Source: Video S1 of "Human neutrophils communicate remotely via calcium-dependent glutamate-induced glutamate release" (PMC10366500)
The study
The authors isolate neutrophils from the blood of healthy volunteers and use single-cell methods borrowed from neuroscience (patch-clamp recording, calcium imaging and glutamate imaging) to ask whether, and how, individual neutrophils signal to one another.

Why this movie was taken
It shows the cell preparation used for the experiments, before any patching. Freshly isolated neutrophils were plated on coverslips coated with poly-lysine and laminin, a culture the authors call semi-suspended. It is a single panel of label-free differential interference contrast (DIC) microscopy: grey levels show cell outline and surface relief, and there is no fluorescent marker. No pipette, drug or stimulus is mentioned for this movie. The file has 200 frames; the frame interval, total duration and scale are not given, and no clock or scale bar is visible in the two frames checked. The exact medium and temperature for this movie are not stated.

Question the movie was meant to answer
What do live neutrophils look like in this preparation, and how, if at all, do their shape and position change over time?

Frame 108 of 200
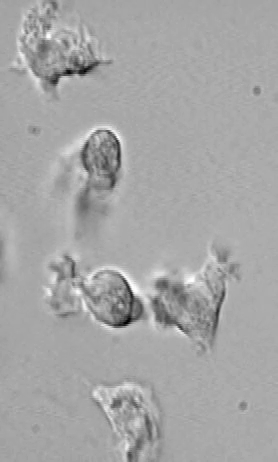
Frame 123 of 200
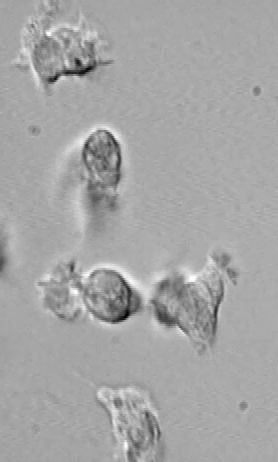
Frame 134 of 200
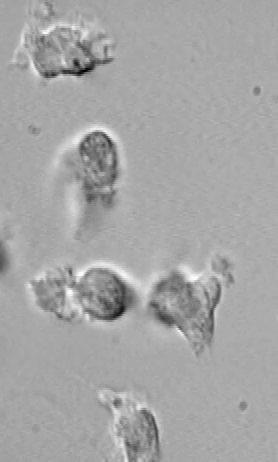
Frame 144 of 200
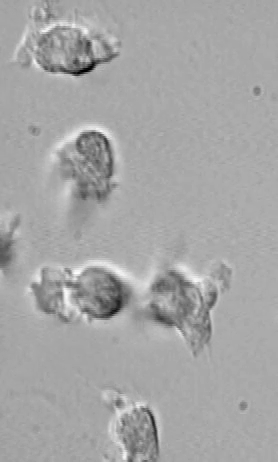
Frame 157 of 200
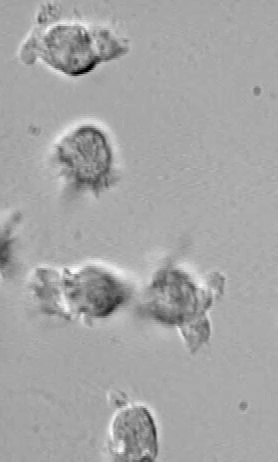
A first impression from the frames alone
A fifth cell comes into view while the left cell advances toward that edge, so two cells may be converging. Frames: a blurred dark mass appears at the edge near frame 108, gains spikes by about 144 and occupies more of the field by 200. Over the same period the left cell's pad ends closer to that edge, although it retracts at times, and the two finish less than about one cell diameter apart. My summary said no cells visibly converge, and it overlooked this cell. Inference: the left cell's travel, read as separation from its partner, could equally be movement toward this newcomer. Independent movement is also possible. Part of the newcomer's apparent approach may be spreading, refocusing or the shift at frame 160.

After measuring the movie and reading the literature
Two crawling neutrophils draw close, perhaps by chance
In one film, one more white blood cell comes into view at the edge and ends very near a neighbour that was already crawling that way; this single meeting fits chance crawling, but the film cannot rule out that one cell was drawn to the other.

The tests that would decide this could not be run: the recording is cropped, there is one encounter, and no signal was blocked. What follows is one newcomer and one neighbour in one movie.

Human neutrophils lightly stuck to a coated coverslip crawl and change shape. The first reader saw a cell appear at the left edge while the left member of a pair moved that way, and asked whether the two converge.

The sighting holds. A blurred body enters at the left edge from about frame 97, turns spiky by 140-150 and grows in view from 24 to 1768 square pixels. It is the sixth cell, not the fifth. The gap to the neighbour's pad falls from 44 pixels at frame 97 to 5-7 at 151-169, widens to 11-15, then nearly closes. A cell is about 50 pixels wide; no clear contact is visible. A small process at the same edge in frames 1-65 means a cell may have been just outside from the start.

Whether one cell attracts the other is open. Against attraction, the neighbour was already closing at 0.22 pixels per frame before the newcomer appeared and at 0.22 during its entry, once motion shared by three tracked cells is removed; its last arm grew away from the newcomer. For attraction, its heading matched the newcomer's bearing in frames 49-127 within error, and its pad sped up from 0.19 to 0.47 pixels per frame as the newcomer appeared. The pad had been as fast, 0.46, in frames 1-49. Without the motion correction, body closing does rise, 0.22 to 0.32; and relative to the other cells it does not slow late. An edge-entering cell must also come inward, so half of the convergence is selection (inference).

The jump at frame 160 is real: all five cell patches shift about 3 pixels while the specks do not, so the specks are probably dirt in the light path. Common motion totals about 7 pixels against 45 for the neighbour. The newcomer's travel cannot be separated from spreading or refocusing.

No other movie opened (0 of 4) can test this. In one stimulated calcium movie, 12 of 23 tracked cells showed no excess approach, but only about 4 pixels could have been detected.

The paper uses the video for shape plasticity and says the preparation prevents study of group behaviour; Figures 1, 2, the graphical abstract and the supplement plot no migration. Random crawling and attractant relay are both known (PMC9038224). Chance is the best account, about 70%, and nothing new is shown.

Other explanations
1. Attraction by a released signal (LTB4, ATP, glutamate): about 18%. For: heading matches bearing in f49-127, pad advance rises at entry, gap ends at a few pixels, and a cell may have been off-field from f1. Against: advance began earlier at the same pad speed, body closing does not rise after removing common steps, late arm goes elsewhere. No blocker, no signal imaged; untested.
2. Left cell moving away from its partner, newcomer irrelevant: about 7%. For: separation grows 52 to 86 px. Against: one pair only; no test separates this from free crawling.
3. Image effect (refocus, spreading, common jumps) as the main cause: about 5%. For: newcomer goes from blurred to sharp; common motion totals about 7 px left. Against: left body moved 45 px. The newcomer's own translation is not measurable because its body is cut by the frame, so its share may be spreading or refocusing.

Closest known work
PMC9038224 (opened, passages), nearest: review of neutrophil amoeboid migration and swarming. Same: random movement, and LTB4 relay that draws neighbours, including human neutrophils in vitro. It warns that the cause of a path often cannot be determined by observing moving cells. Differs: triggered, many cells. Left as new: nothing shown; only one untriggered close approach.
PMC7372224 (opened, passages): swarming at zebrafish wounds by Ca2+ alarm, ATP and LTB4. Differs: damaged tissue and clusters.
PMC10646312 (opened, passages): persistent random walk in Naegleria, citing neutrophil-like HL60 persistence of 278 s; supports uncued persistent runs.
PMC12091226 (opened, passages): neutrophils on endothelium, no pairwise approach.
PMC8152805, PMC5789854 (not opened): abstracts on in vitro swarming and convergence under supplied cues.

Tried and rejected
My own first claims that the heading 'never turned onto the target' and that closing speed differed between phases: withdrawn after adding intervals and finer windows. Specks as drift control: rejected. First segmentation merged cells, replaced. Tracks of top and bottom cells slid off, so only 3 of 5 bodies were used. Closing speeds depend on the drift correction; all three versions are reported where they disagree. mmc4 test is underpowered below about 4 px and lost 11 of 23 cells. mmc3 unsuitable (moving pipette, then fluorescence); mmc5 and mmc7 only viewed.

